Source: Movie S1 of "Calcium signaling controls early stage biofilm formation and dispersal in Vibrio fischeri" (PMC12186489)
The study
The authors adapt a time-lapse microscopy assay, first made for Vibrio cholerae, to follow the biofilm life cycle of the marine symbiont V. fischeri in the lab. Diluted bacteria are left for 1 h in glass-bottomed wells, the wells are washed and refilled with fresh medium, and imaging begins 45 min later.

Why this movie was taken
It compares seven wild-type isolates under one condition, Tris-buffered tryptone medium (tTBS) with 10 mM CaCl2 at 25°C. Top row, left to right: ES114, MB14A5, MB13B2, KB2B1. Bottom row: ES213, SR5, MJ11; the last position is blank. SR5 comes from the squid Sepiola robusta, MJ11 from the fish M. japonica, and the others from the squid Euprymna scolopes. Imaging is differential interference contrast (DIC, 40X air objective), with no fluorescent marker. One image every 5 min for 10 h; no clock or scale bar is visible in the frames supplied. Faint vertical banding can be a camera artifact.

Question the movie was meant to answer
How do the bacteria of each isolate arrange themselves on the glass over time, and does this differ between isolates?

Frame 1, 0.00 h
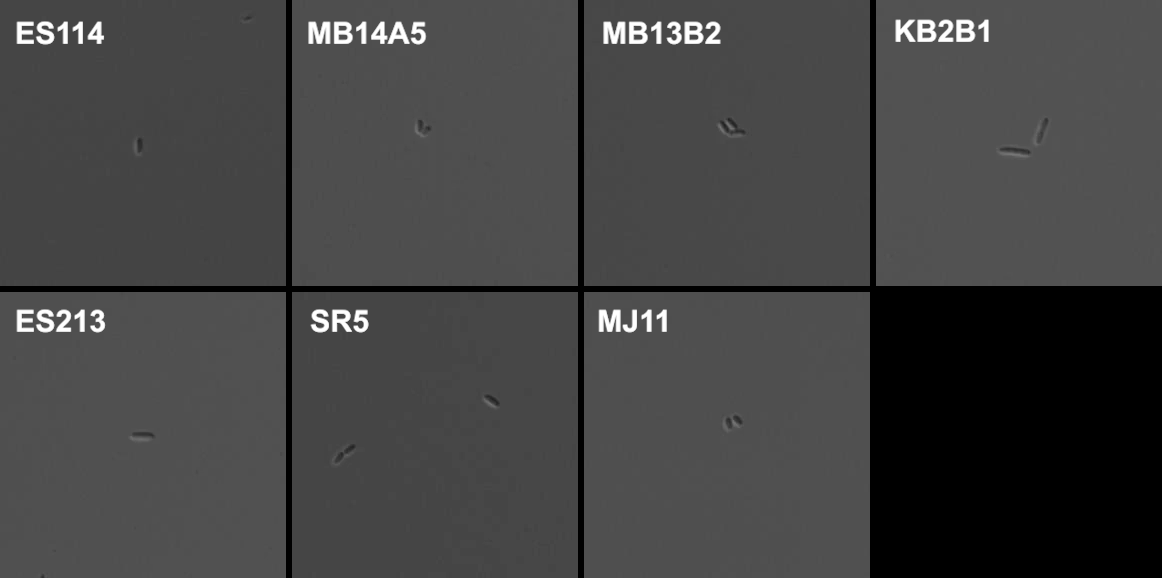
Each well holds a founder population of *Vibrio fischeri*, a rod-shaped marine bacterium that swims with polar flagella and can settle on surfaces or aggregate before colonising its host's light organ. In other work, biofilm formation involves the large surface adhesin LapV, cellulose and the symbiosis polysaccharide SYP [PMC12369385], under regulators that include the SypF network, its inhibitor BinK, and cyclic di-GMP. Calcium, here at 10 mM, about its level in seawater, raises cyclic di-GMP and promotes biofilm formation in ES114 and strains derived from it [PMC8576532; PMC8546588]; whether all seven isolates respond alike is not known from that work. The experiment asks whether daughter cells stay bound to the glass and to each other, spread as a layer, pile up or leave, and whether isolates differ. DIC shows cell bodies through refractive differences, so matrix and gene activity must be inferred.

The isolates are now at the attachment stage, with one to a few cells per field and no established community. ES114 and ES213 each have a lone central rod; MB14A5 and MJ11 have close pairs, and MB13B2 a tight group of about three. These may be recent siblings or cells that landed together. One SR5 rod looks constricted at midcell, suggesting division, while another lies apart. KB2B1's two rods are longer, perhaps nearer division. With so few cells, these are not yet strain differences.

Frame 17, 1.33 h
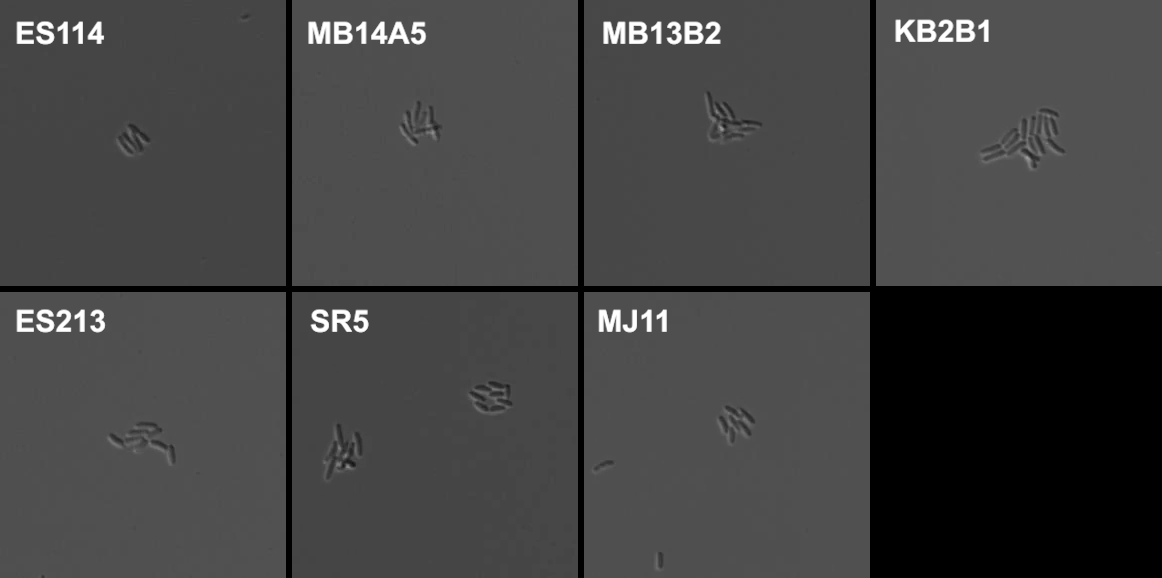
The attached founders are now multiplying in place, and their daughters stay beside them, so each cluster so far grows mainly by division. SR5 shows this best: the constricted rod separated by 0.25 h, confirming the suspected division, while its neighbour elongated, split by 0.42 h and has about eight descendants, a doubling time of roughly 25 to 30 min. KB2B1's long rods also divided by 0.25 h and now form a cluster of about 14, helped by that head start. ES114 has reached only about four cells, but one lineage cannot establish slower growth.

Daughters often swing from end to end to side by side, as in ES114 and SR5, probably because elongating rods push against neighbours held by adhesion. ES213 keeps a looser, branching arrangement. Overlapping or tilted cells in MB14A5, MB13B2 and SR5 hint at growth off the glass. Two isolated MJ11 cells appeared after 1.08 h, probably arriving from the medium; whether they are attached is unclear.

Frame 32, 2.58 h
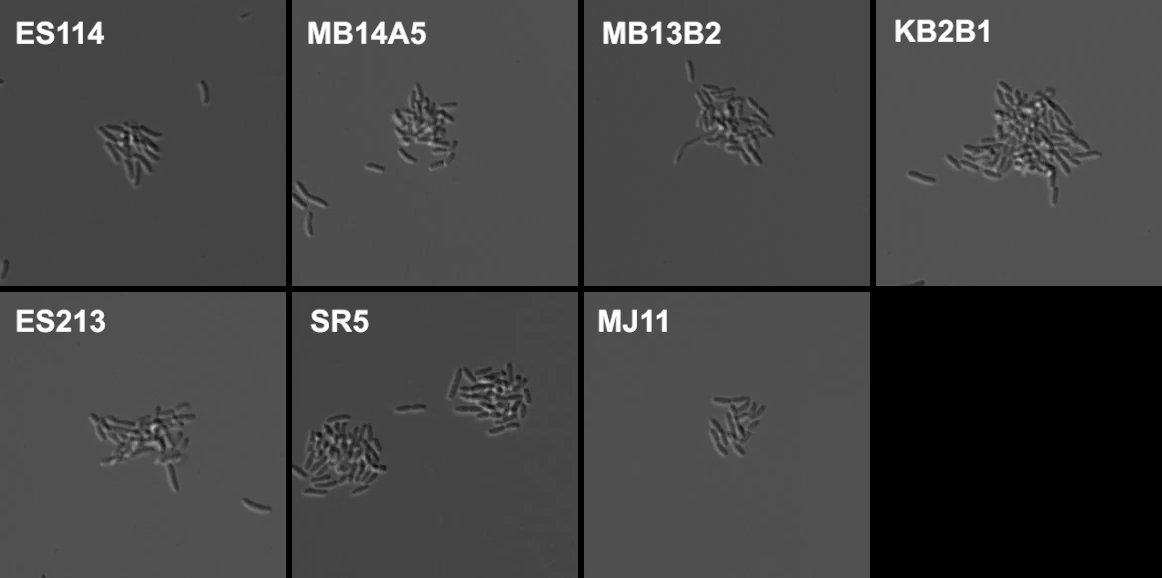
All founder clusters are becoming microcolonies: growth still adds daughters beside their siblings, and the crowded centres now seem to be leaving the glass. In KB2B1, SR5, MB14A5, MB13B2 and ES213, central rods overlap and some appear as compact bright spots, as expected of tilted or end-on cells; ES114, now roughly 16 cells from about five, has a few such spots at its centre too. Growth probably squeezes rods held by adhesion until some tip upward: in *V. cholerae* such a verticalized core is lost when surface adhesion proteins are removed [PMC8599862]. DIC alone cannot separate tipping from stacking. What holds the cells is unlikely to be SYP, cellulose or LapV alone, because in the paper's companion movies ES114 lacking all three forms similar clusters, whereas ES114 without added calcium does not.

MJ11 is the flattest and gappiest, with only an occasional overlapping or end-on cell, but it is not lagging: it has roughly tripled since 1.33 h, from six to about 18 cells, much as ES114 has. Its two isolated cells were gone by 1.50 h, so they were not firmly attached.

Single cells also appear away from clusters. Those in SR5 and KB2B1 stay and lengthen after 2.33 h, and one in MB14A5 has seeded a second small group, so settlement now adds to clonal growth.

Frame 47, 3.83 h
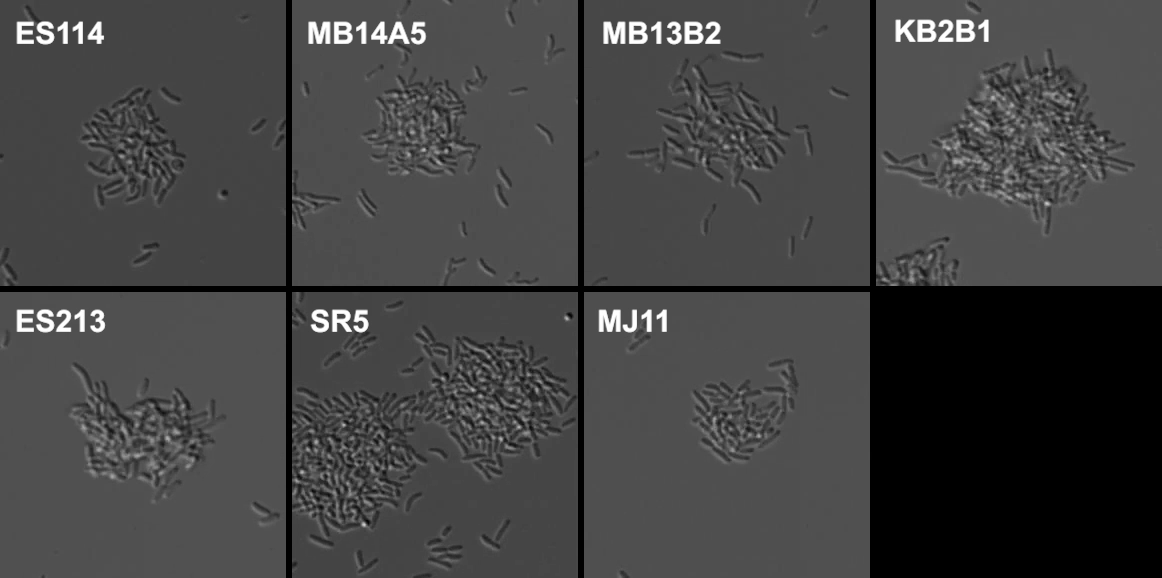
The microcolonies are now expanding by two routes: continued division within them, and absorption of neighbouring lineages. In SR5, the lone rod between the two colonies divided by 2.83 h. Its descendants formed a bridge by about 3.4 h, and the colonies now touch, so this community is no longer a single clone. KB2B1's outlying rod likewise grew into a short chain that joined the main colony, while a second, separate KB2B1 colony has grown into view beside it since about 2.75 h.

Architecture is diverging. KB2B1 has become a dense mass of overlapping rods, suggesting substantial growth off the glass, whereas SR5 covers more surface with many rods still individually resolvable. MB13B2 has opened into a ragged, gappy network, perhaps because its cells hold each other less tightly. MJ11 has roughly tripled again and filled its gaps, so its earlier openness reflected how its cells were arranged rather than poor growth.

Scattered rods multiply around MB14A5 and SR5 but remain few near KB2B1 and MJ11. In SR5 some found small families; others probably come from growth in the medium, though shedding from colonies is possible.

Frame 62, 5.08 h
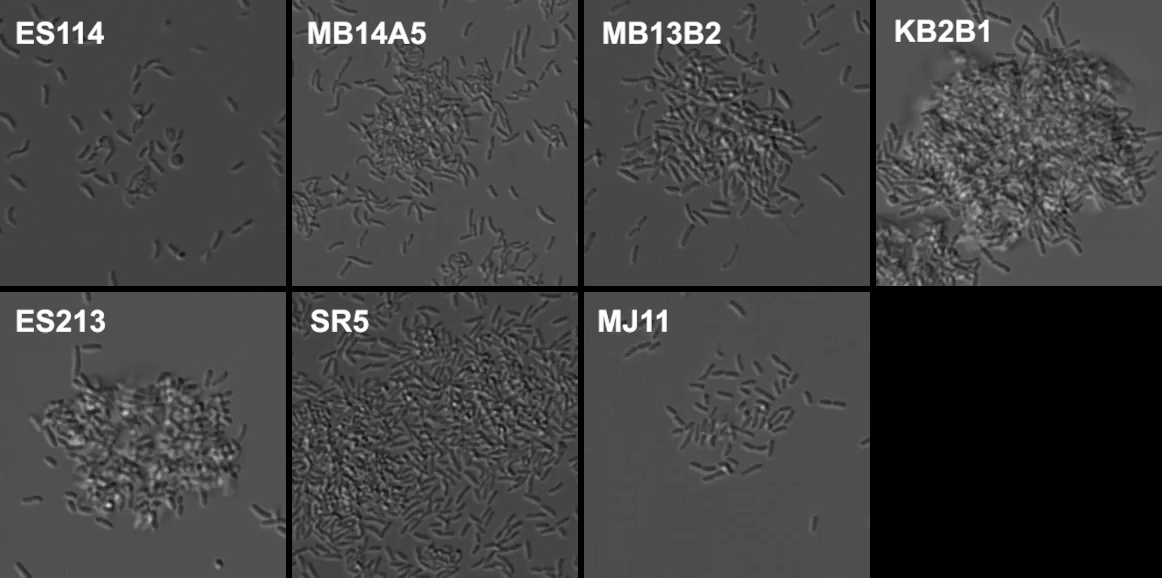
ES114 has dispersed abruptly: its microcolony was still enlarging at 4.75 h, though its edge had loosened, then lost more than half its cells by 5.08 h, leaving scattered rods and a small tangled knot. Division alone cannot thin a colony, so cells must be releasing their hold on siblings and glass, nearly together. MJ11 is following minutes later: its colony was intact at 5.00 h, and by 5.08 h many cells had left, opening wide gaps in its interior.

The release step is unknown. Falling cyclic di-GMP lets the protease LapG cut surface adhesins in *V. cholerae* [PMC7768729], and LapV is released this way in *V. fischeri* [PMC12369385]. But in the paper's companion movies ES114 lacking *lapG*, or all three of its autoinducers, still disperses at about the usual time, so neither is required. Chelating calcium makes an ES114 colony come apart, so loss of a calcium-dependent bond is one possibility. ES114's remaining rods are slightly shorter; MJ11's are not.

KB2B1 and ES213 instead keep building cohesive colonies, whose blurred, overlapping cells indicate thickening above the glass. SR5 has nearly carpeted its field through growth and merging, while MB14A5 spreads among expanding satellite groups. MB13B2 has filled in its gaps, weakening my suggestion of poor cohesion.

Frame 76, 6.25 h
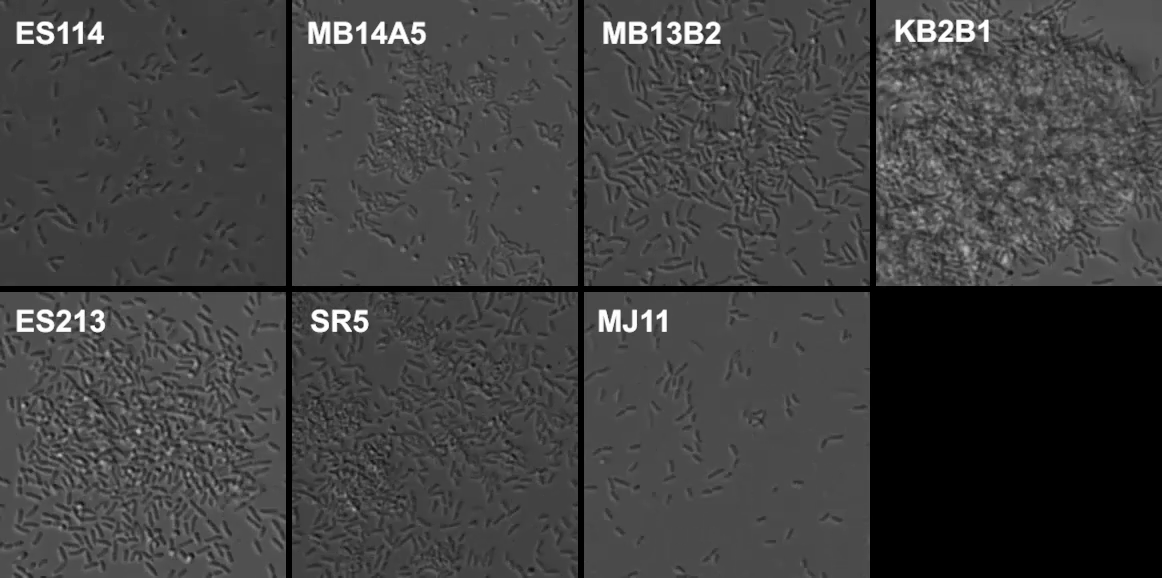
Loss of cohesion is now spreading to more isolates, but colonies come apart in different ways. MJ11 empties from within: by 5.25 to 5.50 h mainly a ring of its former outline remained, and by 5.83 h only scattered rods were left. ES213's thick colony began to loosen at about 5.2 h, its lobes spilling outward, and flattened into a broad field of individually resolved rods that covers about twice the area it did at 5.08 h. Its cells probably release one another before they release the glass, although upper layers may also have swum away. MB13B2 likewise opens outward, so its tighter packing at 5.08 h was temporary.

SR5's carpet thins from about 5.5 h, keeping dense patches, and MB14A5 loses surrounding rods after about 5.7 h but retains its core, so adhesion persists unevenly within one population. KB2B1 instead fused with its neighbouring colony by about 5.4 h and is still expanding. Small colonies dispersed first while the largest is still intact, so local crowding alone cannot set the timing; isolates may differ in adhesion or in their response to nutrients. Autoinducer sensing is a less likely cause, since ES114 without autoinducers disperses normally in a companion movie.

The rods of ES114 and MJ11 also shorten by about a third, mostly between 5.75 and 6.25 h, as expected if division continues while growth slows.

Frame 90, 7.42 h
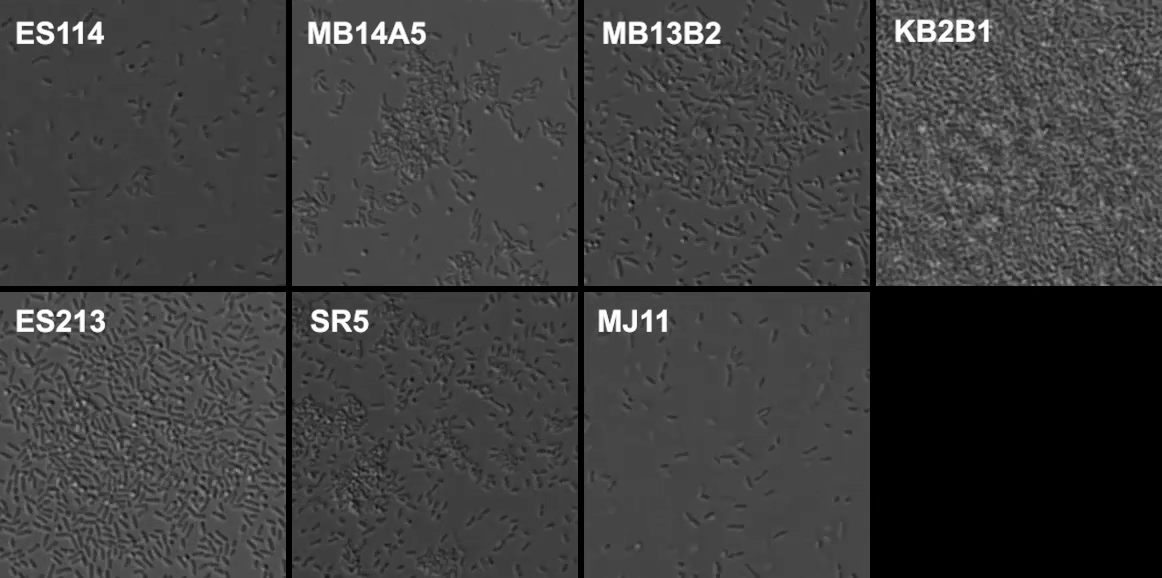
KB2B1, the last large cohesive colony, is now losing its mound structure, much as ES213 did more than an hour earlier. Its edge was still bordered by bare glass at 6.42 h. Rods then filled that gap, and from about 6.83 to 7.42 h the rough, overlapping mass gave way to an even carpet of short rods, many individually resolvable. Division adds cells, but it would not by itself level a thick centre, so cells are probably releasing one another and spreading or leaving from upper layers. The largest colony was therefore delayed, not exempt.

ES213 spreads into a more uniform layer that nearly fills its field. MB13B2 kept spreading until about 6.5 h and only then began to thin, while SR5 thins further, retaining compact patches. MB14A5's core hardly changes, suggesting that its remaining cells are still held by adhesin or matrix.

ES114 and MJ11 do not rebuild colonies, but MJ11 shows a brief second settlement: its scattered rods become more numerous from about 6.4 h, are densest near 6.6 h, then decline through 7.42 h. In both isolates only about half the rods hold their place over five minutes, so many are short-term visitors, but ES114's small central knot stays put. Shorter rods in several isolates fit slowing growth.

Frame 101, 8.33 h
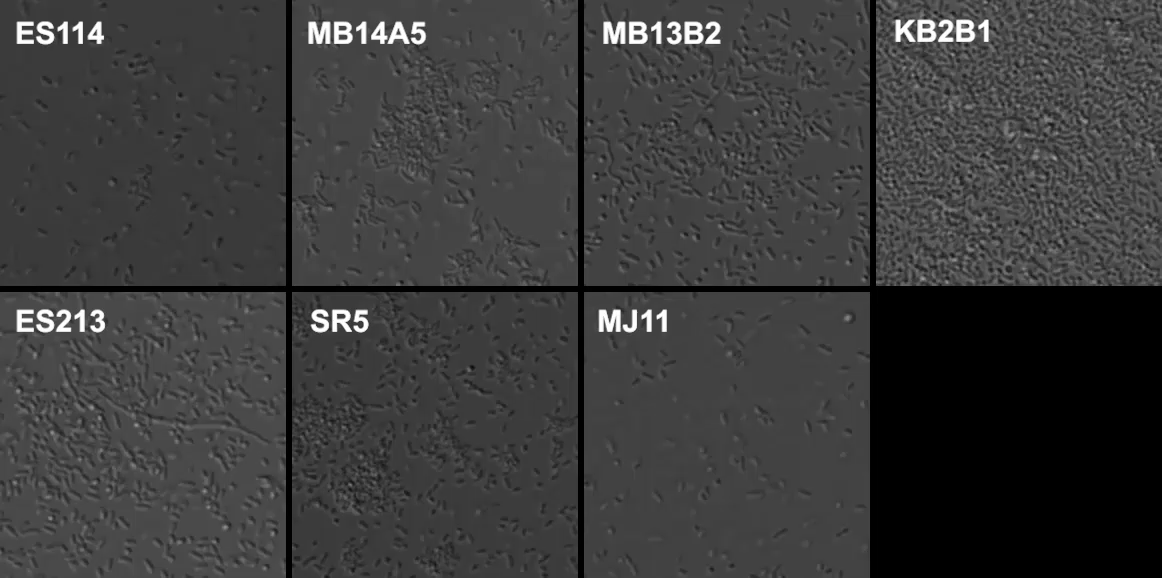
ES213 has moved from spreading to losing cells. Its even field kept close spacing until about 7.8 h, then gaps widened quickly by 8.0 h, leaving a patchy layer of shorter rods. This supports the earlier idea that its cells release one another first and the glass later. The thinning reveals a filament many rod-lengths long, with a shorter one beside it, probably cells that kept elongating without dividing, although end-to-end cells would look similar. The long one stays in place while neighbours leave.

KB2B1 continues to flatten: the out-of-focus lumps left from its mound shrink to a few spots, but a nearly confluent basal layer remains, so loss of stacking has not yet become detachment from the glass.

MB13B2 thins slowly, while the compact cores in MB14A5 and SR5 persist, consistent with a strongly bound subpopulation. ES114's much smaller central group persists too. MJ11 stays sparse, with no sign of rebuilding.

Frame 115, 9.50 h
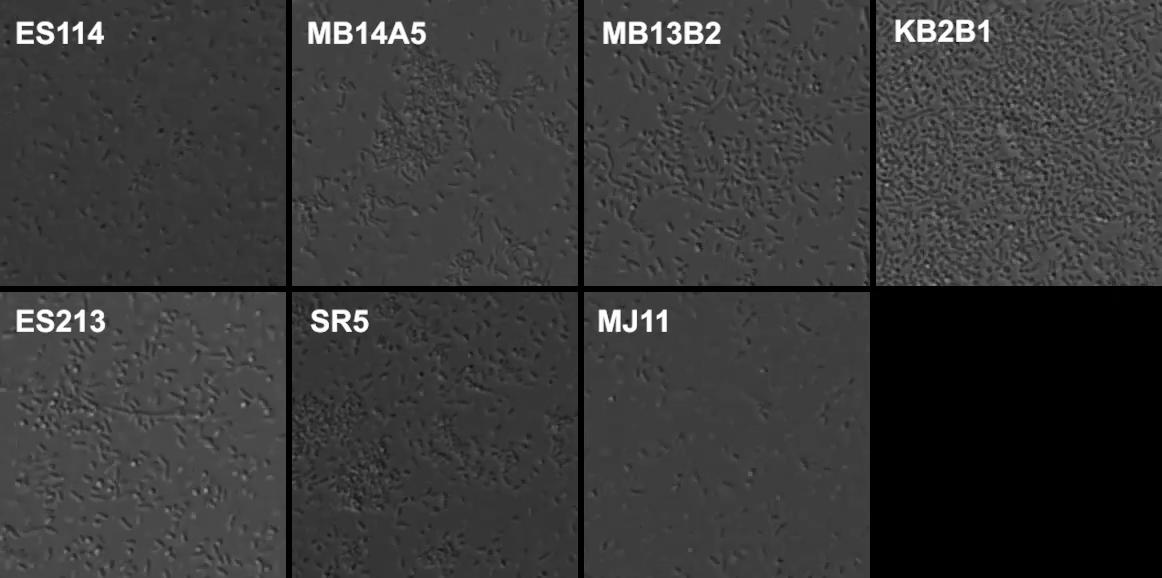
The populations have entered a slow late phase: most remaining cells hold their places, and no isolate rebuilds a colony. ES213 still loses cells, its gaps widening mainly before about 8.75 h and leaving small groups. Its long filament also changes: it was continuous at 8.50 h, but at 8.58 h its far stretch lay apart, shifted sideways from the rest, and by 8.67 h that stretch was gone, leaving a shorter segment that then swung straighter. The filament therefore probably broke, or two end-to-end filaments came apart, and the loose piece left the glass.

KB2B1 has lost nearly all its raised spots, and small gaps now open between short rods, so its basal layer may be starting to release the glass, far more slowly than ES213's did.

SR5 and MB14A5 keep their cores, and MB13B2 its patchy layer, with little net loss. Slightly softer focus makes these cells fainter, so that alone is not departure. Such persistence suggests residual adhesin or matrix, while nutrient depletion probably limits regrowth. ES114 and MJ11 remain sparse, though scattered rods become a little more frequent in ES114 after about 9 h.

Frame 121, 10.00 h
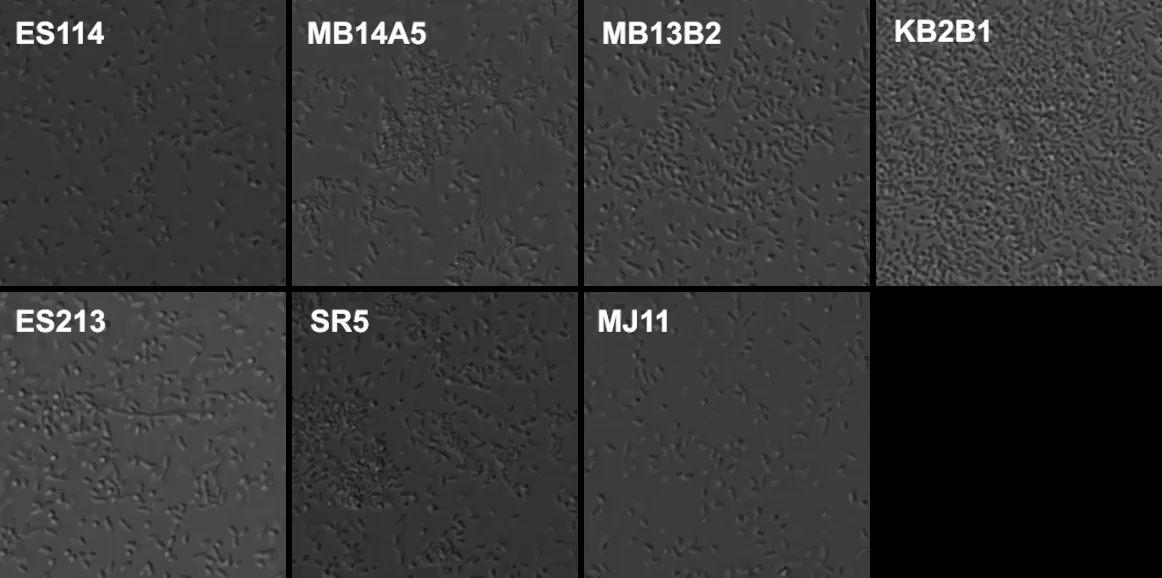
The communities end the recording in a near-standstill. KB2B1 keeps its dense basal layer, and the gaps near its margin widen only slightly, so release from the glass remains slow. ES213's small groups and shortened filament persist with little further loss, suggesting that its main detachment phase is over. The compact cores in MB14A5 and SR5, and MB13B2's patchy layer, also endure, probably through residual adhesin or matrix.

ES114 and MJ11 show somewhat more rods near the glass, most clearly in MJ11 after about 9.75 h. They lie scattered rather than in sibling clusters, so swimmers settling or passing by are likelier than colony regrowth, although clearer focus may contribute.

Over 10 h, all seven isolates grew as clusters and then lost cohesion, but they differ in colony size, timing and how much stays attached. That fits strain differences in adhesion, matrix or dispersal signalling, which one field per isolate and unlabelled DIC cannot separate.

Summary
*Vibrio fischeri* builds a surface community when attached founders divide and daughters stay bound to siblings and glass; it dismantles that community when those bonds weaken. From one to a few founders per field at 0 h, all seven isolates formed microcolonies by 2.58 h. Central rods overlapped or tipped in most, probably squeezed upward by growth. Colonies then enlarged by division and, in SR5 and KB2B1, by merging with neighbouring lineages.

Cohesion was lost on different schedules. ES114 dispersed at about 4.75 to 5.1 h and MJ11 from just after 5.0 h to 5.8 h. ES213 and MB13B2 opened outward from about 5.2 to 6.5 h, while SR5 and MB14A5 thinned around surviving cores after about 5.5 h. KB2B1's mound flattened at about 6.8 to 7.4 h, leaving a dense basal layer. ES213 lost cells mainly between 7.8 and 8.75 h; little changed afterward. What sets these transitions is not visible in DIC. In the paper's companion movies, ES114 needs calcium to cluster and comes apart when calcium is chelated, yet it clusters without SYP, cellulose and LapV and disperses without LapG or autoinducers. A calcium-dependent bond not explained by these components alone is therefore likely in ES114; other isolates are untested there.

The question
All isolates first form clusters and later lose cohesion, but their arrangements differ. At 6.25 h, KB2B1 is a thick mound, ES213 and MB13B2 are broad fields of separate rods, SR5 and MB14A5 keep dense patches among scattered rods, and ES114 and MJ11 are sparse. At 8.33 and 10.00 h, KB2B1 alone remains nearly confluent.

The movie answers partly. It clearly shows how these fields changed, with the largest contrasts at 6.25 and 8.33 h. It cannot by itself establish isolate differences: each isolate has one field, founder numbers differ at 0 h, and thickness is not measured. ES114 alone varies in the companion movies, dispersing between about 4.8 and 5.7 h, so small timing gaps here mean little, whereas KB2B1's delay lies outside that range. One field per strain also cannot support a host-related pattern.

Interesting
1. ES213 and KB2B1 lose their piled structure before most basal cells leave. Bonds between cells and bonds to glass may be released separately. I am moderately sure of the sequence, less of the cause. Confocal imaging with labelled matrix and adhesins in these two isolates, with calcium chelated before or after flattening, could test it; *lapG* is a weaker candidate, since ES114 lacking it still disperses.

2. MB14A5 and SR5 keep compact cores from 6.25 to 10.00 h while surrounding rods thin out; ES114 keeps only a small knot. Cores may hold more matrix or unresponsive cells. Persistence is clear; the explanation is a guess. Matrix staining, cyclic di-GMP reporters and regrowth of recovered core cells could separate inherited from temporary differences.

3. Rods shorten as communities age, in ES114 and MJ11 mostly between about 5.75 and 7.5 h, to roughly half their earlier length, yet ES213 contains a very long filament that lost its far stretch at about 8.6 h. Shortening probably reflects slower growth with continued division; the filament may be one cell that failed to divide or a chain. I am confident about shortening, unsure about the filament. Membrane and DNA stains, plus medium replacement, would test these ideas.

